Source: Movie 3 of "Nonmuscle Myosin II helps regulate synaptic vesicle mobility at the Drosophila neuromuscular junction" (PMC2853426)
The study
The authors change the level of Nonmuscle Myosin II (gene zipper), or inhibit myosin light chain kinase with ML-9, in Drosophila larvae, and use fluorescence recovery after photobleaching (FRAP) to test what this does to synaptic vesicle movement inside unstimulated nerve terminal boutons.

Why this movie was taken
It is the example for neuronal RNAi knockdown of zipper (elavC155Gal4; UAS-sytGFP/+; UASzipRNAi/+), to be compared with a control movie. Green is synaptotagmin-GFP, which marks synaptic vesicles. Dissected third-instar larva in saline with no added calcium; type I bouton at muscle 7/6, confocal, single panel. 60 images over about 2 min (about 2 s per frame). Four baseline scans are taken; before the fifth, a small 24 × 30 pixel region is bleached with the laser, then 56 more scans follow. The bleached position is not marked in the frames shown; no clock or scale bar is visible.

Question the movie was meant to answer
How does vesicle fluorescence in the bleached region behave over time when Nonmuscle Myosin II is knocked down?

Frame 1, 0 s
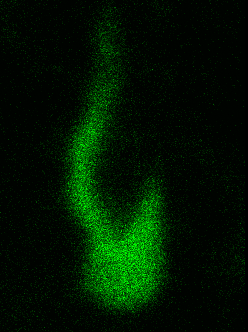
This is a motor neuron terminal on larval muscle, where a type I bouton stores glutamate-filled synaptic vesicles and, when calcium enters, fuses some of them with its membrane and recycles them. Synaptotagmin is the calcium sensor carried in the vesicle membrane, so its GFP tag reports where the vesicle population sits; single vesicles, about 40 nm across, are far too small to resolve. The vesicles pack one end of the bouton densely and continue into two arms, a long curved one and a short tapering one, around a vesicle-poor space. In type Ib boutons vesicles lie at the periphery and the centre is nearly free of them (PMC4111356), so the arms are probably parts of that vesicle-rich rim in this optical section. The lower part of the long arm is nearly as vesicle-rich as the bouton body, which fits a rim better than a bare axon; its fainter far end may be a neck or neurite. No dark gap breaks the signal, as expected for an unbleached baseline.

With no added calcium and no stimulation, evoked release should be minimal, so vesicle movement here should mostly reflect resting mobility: diffusion, transient tethering and perhaps motor-driven transport. Bleaching will darken the tags in one small region, and signal can return there mainly as unbleached vesicles move in. Nonmuscle Myosin II pulls on actin filaments and could move vesicles or keep the actin network permissive, in which case knockdown should slow that return. If it instead holds vesicles, as Myosin VI appears to do at this synapse (PMC4111356), its loss would free them. A single frame cannot yet show mobility.

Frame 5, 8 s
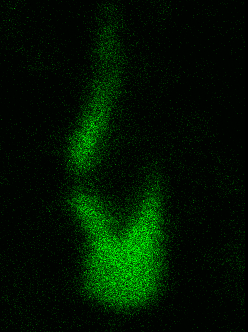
The vesicles lying across a short stretch of the bouton's long arm have just lost their fluorescence to the laser, while the terminal itself stays in place. Over the four baseline scans the synaptotagmin-GFP distribution held steady, so the resting terminal showed no net vesicle redistribution at this resolution, although individual vesicles could still have been exchanging places. The dark gap then appears within a single scan, spans the whole width of the arm and keeps about a third of the earlier signal. This fits GFP bleaching: the vesicles are probably still there, only invisible. The flanking segments keep their position and shape, which argues against the arm having been severed or pinched.

Because the gap crosses the arm from side to side, unbleached vesicles can enter mainly from its two ends, one facing the dense bouton body and one the far side. Both borders are fairly distinct, with a partial loss of signal just outside them, so little mixing is apparent yet. How far knockdown limits mobility depends on the refilling that follows and the control.

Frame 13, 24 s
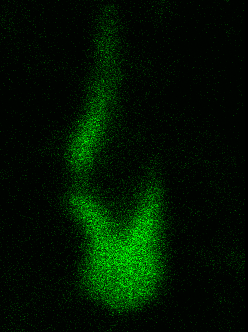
Unbleached vesicles are starting to enter the bleached stretch, but slowly. Corrected for the slight fading of the whole terminal, the synaptotagmin-GFP signal there climbs from about a third of its starting level at 8 s to nearly 40% by 24 s. By 22-24 s a dim bridge joins the two flanking segments, still well below their brightness, and both borders remain recognisable. The bridge makes the outline of the arm easier to follow, strengthening the view that it was bleached rather than cut.

A small soluble protein would be expected to fill so short a gap within about a second, so this pace fits a tag carried on vesicles, many of them probably slowed by crowding and by tethers to one another or to actin. Some of the return could instead be synaptotagmin spreading in the plasma membrane, which these images cannot separate. The bouton body shows no clear depletion, as expected if only a small share of its vesicles has moved. In the study's control movie the bleached stretch is already back to about 57% of its starting level by this time, so this terminal refills slowly beside that one. That is what losing myosin should produce if myosin aids vesicle movement, but one bouton of each kind cannot establish it.

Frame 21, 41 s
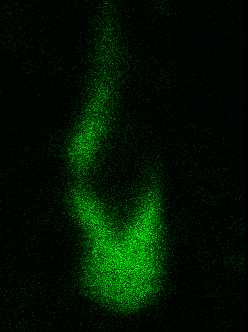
Unbleached vesicles keep trickling into the bleached stretch, and recovery remains gradual and incomplete: by 41 s the synaptotagmin-GFP bridge holds a little over 40% of its starting signal after allowing for the slow fading of the whole terminal. Its border on the side of the bouton body looks slightly fuller, while the border on the far side does not. The stretch is still the dimmest part of the arm between its two flanks. A filling edge is what random exchange would produce: labelled vesicles wander in while darkened ones probably wander out. No bright packet crosses the gap, so the frames give no sign of bulk directed transport, though single vesicles would be invisible.

The segment beyond the gap fades only in step with the bouton body, as repeated scanning would cause, so it gives no evidence of vesicles leaving it. The bouton body keeps its shape and dense vesicle content, so supply is not obviously limiting; tethering and crowding more likely are. Some vesicles therefore remain mobile despite zipper knockdown, but fewer or slower ones than in the control movie, where about 65% of the signal has returned by this time.

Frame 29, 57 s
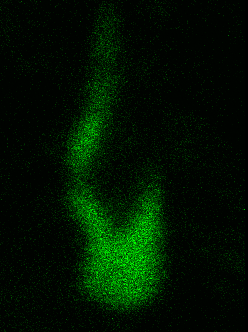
Vesicles are still exchanging slowly into the bleached stretch. Across these 16 s the synaptotagmin-GFP bridge gains a further few per cent of its starting signal, reaching about 45-48% once the fading of the whole terminal is allowed for, and it remains clearly dimmer than the arm on either side. The gain is easy to miss by eye because scan-to-scan noise and steady scan bleaching work against it. Nearly 50 s after the bleach, many of the darkened vesicles are probably still in place, held by tethers or crowding. Simple diffusion also slows as the brightness difference across the borders shrinks, so slowing alone would not show a tethered fraction.

The segment beyond the gap stays about as bright as at 41 s, and the bouton body also keeps its dense vesicle pool, which argues against a shortage of labelled vesicles. Vesicles in unstimulated Drosophila terminals are known to refill a bleached region rapidly (PMC4111356), and the study's control bouton is near 70% by now. The restricted exchange here is therefore compatible with loss of myosin-assisted movement, though a single bouton could be slow for other reasons.

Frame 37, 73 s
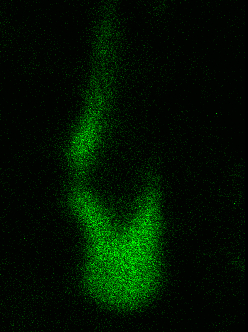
The vesicles in and around the bleached stretch show no clear net redistribution over these 16 s. The synaptotagmin-GFP bridge fluctuates from scan to scan but does not climb steadily, and at 73 s it is still a little below half its starting level and dimmer than the arm on either side. More than a minute after the bleach, this persistence strengthens the guess that many darkened vesicles are held in place. In other synapses, resting vesicles are clustered by proteins such as synapsin (PMC8002314), and similar clustering, perhaps with actin, is plausible here. Slow exchange could continue below the noise.

The segment just beyond the gap holds its brightness, and the fainter far part of the arm fades no more than the bouton body does, so neither shows a net loss of vesicles. The bouton body keeps its shape and dense vesicle pool. The control bouton stands at about 71% at this time, so the restriction here is greater than in that bouton. It remains compatible with myosin loss, but one pair of boutons cannot separate that from ordinary variation in tethering.

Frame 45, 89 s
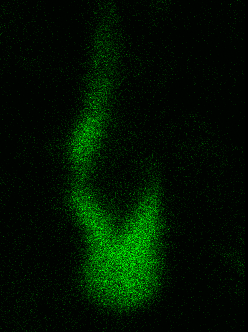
Labelled vesicles are still seeping into the bleached stretch, very slowly. The synaptotagmin-GFP bridge is slightly fuller in the last few scans to 89 s than at 73 s, close to half its starting level once terminal-wide fading is allowed for, but the gain is only a few per cent, little more than scan-to-scan noise, and the stretch is still dimmer than the arm on either side. This drift suggests that the earlier apparent standstill was slow exchange rather than a complete stop. Some vesicles may bind and release tethers over tens of seconds, so the poorly mobile fraction need not be permanently fixed.

The segment beyond the gap fades only as the bouton body does, so nothing shows a net loss of vesicles from it. The bouton body keeps its dense vesicle pool and shape, with no sign of contraction or bulk vesicle flow. Loss of myosin could be making this exchange slow; the control bouton has almost stopped gaining by now, but at a much higher level, about three quarters of its starting signal.

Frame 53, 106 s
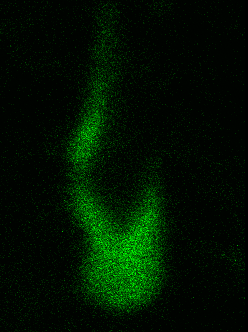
The vesicles in the bleached stretch have come close to a steady state: the synaptotagmin-GFP bridge varies between scans and gains at most about one per cent of its starting signal from 89 to 106 s, too little to be sure of within this interval, and it remains the dimmest part of the arm between its two flanks. The slight filling reached by 89 s has been kept rather than lost, which fits a slow net entry of vesicles more than a passing flicker.

Almost 100 s after the bleach, about half of the starting signal is still missing. That fits a mixed population in which a mobile minority has exchanged while many darkened vesicles stay held, probably by tethers or crowding, or a population that moves very slowly throughout. Scan bleaching has taken more than a tenth of the signal from the whole terminal and so hides part of the small continuing influx. The bouton body and the arm keep their shape and overall vesicle distribution, giving no sign that the terminal is deteriorating. Incomplete recovery is compatible with reduced myosin; the control bouton, at about 75% now, recovered much further.

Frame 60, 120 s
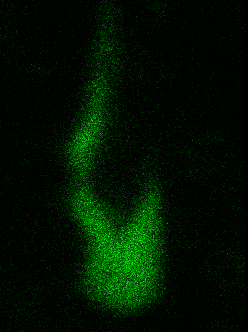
The vesicles end the recording still only partly exchanged: from 106 to 120 s the synaptotagmin-GFP bridge shows no gain beyond scan-to-scan variation, and it is still dimmer than the arm on either side. Corrected for scan bleaching, the stretch has gone from about a third of its starting signal just after the bleach to about half, so only a quarter to a third of what was lost has returned. Most of that came in the first minute, with a much slower gain afterwards. Many darkened vesicles probably remain held by tethers or crowding. The flank beyond the gap fades about as much as the bouton body, so it gives no evidence that vesicles left it.

The bouton keeps its shape and dense vesicle pool, so neither terminal collapse nor a shortage of labelled vesicles readily explains the deficit. For this knockdown terminal, the answer is slow, incomplete recovery. The control bouton regained more than 60% of its loss in the same time, and ML-9, which should inhibit myosin activation, left another bouton with under 20%. That pattern is what would be expected if Nonmuscle Myosin II normally helps resting vesicles move, by pulling on actin or by remodelling it. Only replicate boutons can show how much mobility the knockdown removed.

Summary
A motor neuron terminal stores synaptic vesicles in boutons. At rest, without added calcium, these probably move by diffusion, transient tethering and perhaps actin-myosin activity. Synaptotagmin-GFP reports the vesicle population, not single vesicles. From 0 to about 6 s, vesicles densely filled the bouton body and continued into a long arm, probably part of the vesicle-rich rim around a vesicle-poor centre, with no net redistribution. By 8 s, the laser had darkened about two thirds of the signal across a short stretch of that arm. Labelled vesicles could then enter mainly from its two ends. The stretch held nearly 40% of its starting signal by 24 s, corrected for fading of the whole terminal, and about 45-48% by 57 s. It then gained only a few per cent more, reaching about half at 120 s, still dimmer than its flanks. Scan bleaching took about 15% of the signal everywhere and hid most of that late influx. The bouton kept its shape and dense vesicle pool throughout, so supply was probably not limiting. Many darkened vesicles were probably held in place by tethers or crowding.

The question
With zipper knocked down, fluorescence returned slowly and incompletely: from about a third of the starting level at 8 s to about half at 120 s, or a quarter to a third of the loss, with a time constant near 45 s. The control bouton regained more than 60% of its loss with a time constant near 20 s. The movie answers the descriptive question for this one terminal clearly. It answers the question about myosin only partly. Slower refilling than control is compatible with myosin aiding vesicle movement, and the ML-9 bouton, which regained under 20%, points the same way. However, each condition is one bouton, and the arm bleached here is thinner than the control's, so replicates must decide.

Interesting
1. The effect of myosin may depend on its level in both directions. The study's example for moderate reduction refilled at least as fast as control, to about 80% of its starting signal, whereas its overexpression example regained only about a fifth of its loss. Too much myosin might hold vesicles, a moderate loss free them, and a severe loss remove a driving force or disorganise actin; in other work, disrupting actin reduced vesicle mobility at this synapse, whereas losing Myosin VI raised it (PMC4111356). Confidence is moderate that these examples differ, low on cause. Measuring myosin level and recovery in the same boutons would test it.

2. The border facing the bouton body filled slightly by 41 s, while the far border did not. The bouton body's large pool might supply more vesicles than the far side does. Confidence is low, because noise and small shifts could produce it. Photoactivating vesicles on one side at a time would test it.

3. The decelerating return could reflect two populations, mobile vesicles and tethered ones, or vesicles and synaptotagmin in the plasma membrane. One slowing curve that levels off fits the time course well, so the movie does not require two mobile components. Confidence is moderate for the time course, low for its cause. Longer recordings, a second bleach of the same stretch, a plasma-membrane FRAP control and actin or synapsin disruption would help separate these.

